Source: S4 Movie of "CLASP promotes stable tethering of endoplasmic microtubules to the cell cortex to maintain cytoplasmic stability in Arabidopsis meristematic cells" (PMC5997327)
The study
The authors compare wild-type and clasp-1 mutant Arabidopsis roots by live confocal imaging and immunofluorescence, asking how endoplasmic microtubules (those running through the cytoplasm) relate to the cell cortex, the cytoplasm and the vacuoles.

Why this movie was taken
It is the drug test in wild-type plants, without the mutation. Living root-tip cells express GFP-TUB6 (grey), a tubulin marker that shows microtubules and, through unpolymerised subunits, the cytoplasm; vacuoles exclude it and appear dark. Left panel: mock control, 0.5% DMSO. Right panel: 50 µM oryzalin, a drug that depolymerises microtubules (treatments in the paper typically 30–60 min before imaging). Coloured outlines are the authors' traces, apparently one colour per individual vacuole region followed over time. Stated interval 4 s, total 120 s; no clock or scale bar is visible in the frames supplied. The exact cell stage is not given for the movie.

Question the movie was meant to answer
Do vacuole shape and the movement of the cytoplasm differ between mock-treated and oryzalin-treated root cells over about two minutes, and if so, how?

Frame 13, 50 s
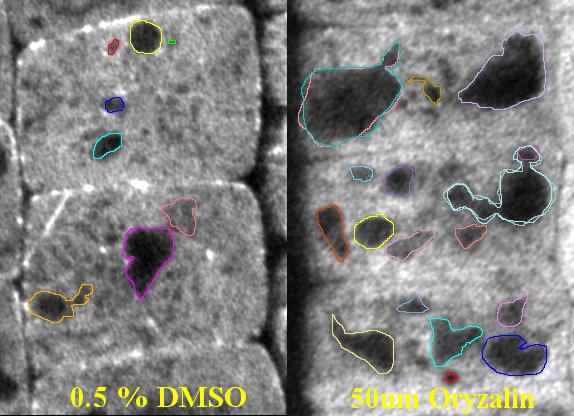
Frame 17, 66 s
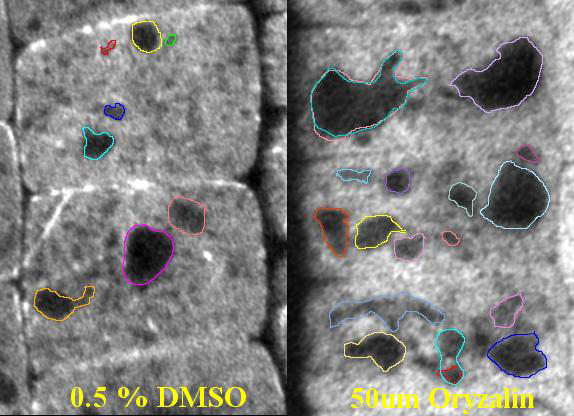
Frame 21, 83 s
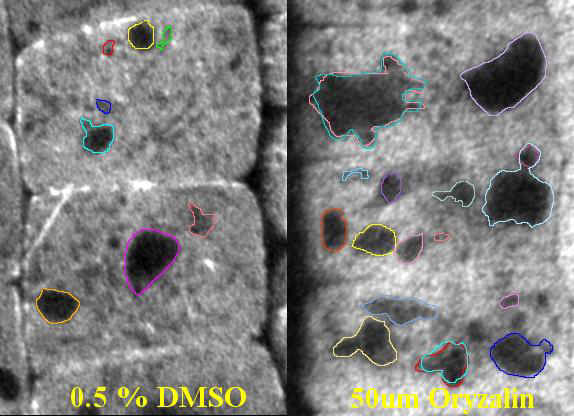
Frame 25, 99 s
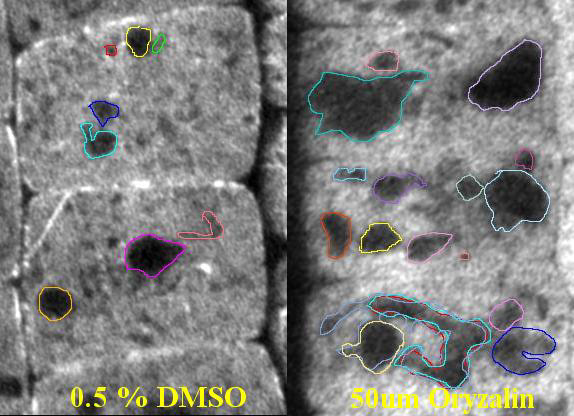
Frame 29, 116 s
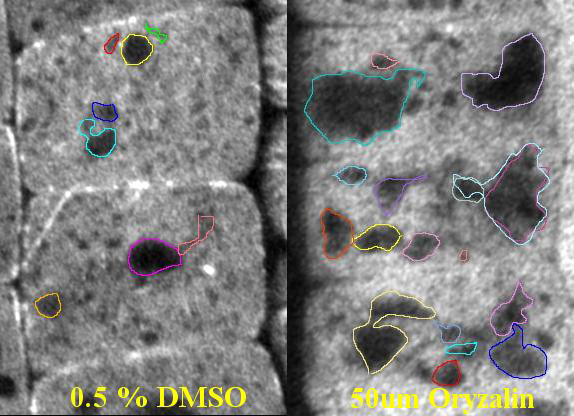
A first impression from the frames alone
A compact vacuole abruptly becomes a long tubule that then takes part in a cell-wide linking episode. Seen: a small profile stays compact in frames 1-13, is a tubule in frame 14, and is several times longer by frames 16-20, running roughly parallel to the row of vacuoles. It shortens in frame 21, bends in frame 22, and is part of bridges linking nearly all profiles in frame 23. It then takes part in the hooked body of frame 25 and later joins the near-side vacuole. The network is therefore an episode lasting about 50 s, not constant flicker. Inference: an internal strand may have rotated or been pulled into the plane, or membrane may have been drawn out along an actin cable. The paler bridges fit thin tubules partly filling the section. What starts the episode, and why only this cell shows it in two minutes, is unexplained.

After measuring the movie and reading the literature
A small vacuole stretches, then neighbours briefly join
In one of three root cells treated with a microtubule-dissolving drug, a small vacuole profile lengthened into a pale tube and, for about 20-25 seconds, dark bridges joined most of the vacuoles visible in that slice; whether the vacuoles really connected or an existing network moved through the slice is untested.

What cannot be tested comes first: the movie is one optical plane with no vacuole-membrane or actin marker, and its mock half has too few vacuoles to compare. Cause and mechanism are therefore open, and everything below concerns one episode in one of three oryzalin-treated cells.

Meristematic root cells hold many small vacuoles, which a confocal section cuts as separate dark islands. The first reader saw one island become a tubule and then join a cell-wide linking episode. Both are in the grey pixels. In frames 14-15 a pale arm grows from the small profile while the near-side vacuole raises a thin spur, and by frame 16 they look joined. So the long tubule is at least partly two pieces meeting, over about 20 s rather than abruptly. Linking between the outer vacuoles is then better for six consecutive frames, 22-27, than in the rest of the movie except an isolated dip at frame 16. Frame shuffling rarely gives such a run (p = 0.00005; p = 0.017 in raw pixels), and the other two cells show none. The linking lasts about 20-25 s, not 50. Some results cut against it: frame 23, the most striking, depends on how outlines are removed, and a refitted-path test for the tubule did not separate it from control regions.

The bridges are much paler than vacuole lumen, and total darkness along the tubule rises by 31%, so some material probably enters the plane. But the original profile pales as the arm grows, and a wider box loses darkness in that phase, which fits redistribution within the plane. I favour an existing network carried through the section (about 60%) over real drawing-out (about 28%); both may act. Root meristem vacuoles are already known to be a dynamic interconnected tubular network, whose fast motion needs actin. Large actin cables are lacking at this stage, the authors note. New fusion is not shown: in the untreated, membrane-labelled S6 movie, touching vacuoles mostly keep membranes between them.

Neither other movie opened repeats the full sequence. Vacuoles join by eye in clasp-1 cells of S3, but the numeric test was not usable there.

The paper reports the greater mobility and probably plots this cell, flipped, in Fig 5G, whose blue trace shows the ring and the long excursions. That identity is my inference by eye; stage and duration labels differ. It does not describe the timing or the linking. This is a real but ordinary example of known vacuole network dynamics.

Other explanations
1. Real drawing-out in the plane, with an arm from the small profile meeting a spur from the near-side vacuole (about 28%, raised after). For: profile pales as the arm grows; arm and spur are visible separately in frames 14-15. Against: total arc darkness still rises 31%. Pulling along an actin cable is untested, and the paper notes these cells lack large cables.
2. New fusion making a transient cell-wide lumen (about 6%). For: authors give several colours one outline in frame 23; upper tubule and near-side vacuole stay joined in frames 27-30. Against: other links break by frame 28; no membrane marker; in untreated S6, touching vacuoles keep membranes between them.
3. Outline or filling artefact (about 4%). For: frame 23 depends on the mask. Against: sustained run persists under four other treatments, weakest p = 0.017.
4. Stage drift, focus jump or bleaching (about 2%). Against: flat drift and sharpness; neighbours do not link at that time.
Chance clustering of ordinary changes in one cell, n = 1, cannot be excluded under any of these.

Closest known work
Nearest: PMC11635288 (opened, passages). Arabidopsis root meristem vacuoles are a dynamic, interconnected tubular network, shown by 3D imaging and FRAP. Same tissue and thin links. Left as new: only the timing of one elongation-and-linking sequence under oryzalin, in one cell.
PMC12583038 (opened, passages): root rhizodermis tonoplast motility over 120 s, with 'rapid events', inhibited by latrunculin B. Same time scale; bulk correlation measure, no microtubule drug in the passages read.
PMC9967756 (opened, passages): review; F-actin supports connectivity of tubular vacuoles in BY-2; cites oryzalin as having no significant effect on vacuole shape during diffuse growth; moss vacuole protrusions need microtubules.
PMC4844346 (not opened, abstract opening): dynamic tubules from storage vacuoles in barley aleurone.
PMC6801981 (not opened, abstract opening): NET4A at constricted vacuole regions.

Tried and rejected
Automatic extraction of the slate outline by colour failed. Component counts depend on threshold and cell edge. Refitted-path test for tubules failed its control. S3 linking numbers invalid with moving or fixed windows. DMSO count dominated by dark areas that do not look like vacuoles. Drift, repeated frames and focus jump tested and rejected as causes. My first claim that material simply enters the plane throughout was narrowed: during elongation the two darkness measures disagree.

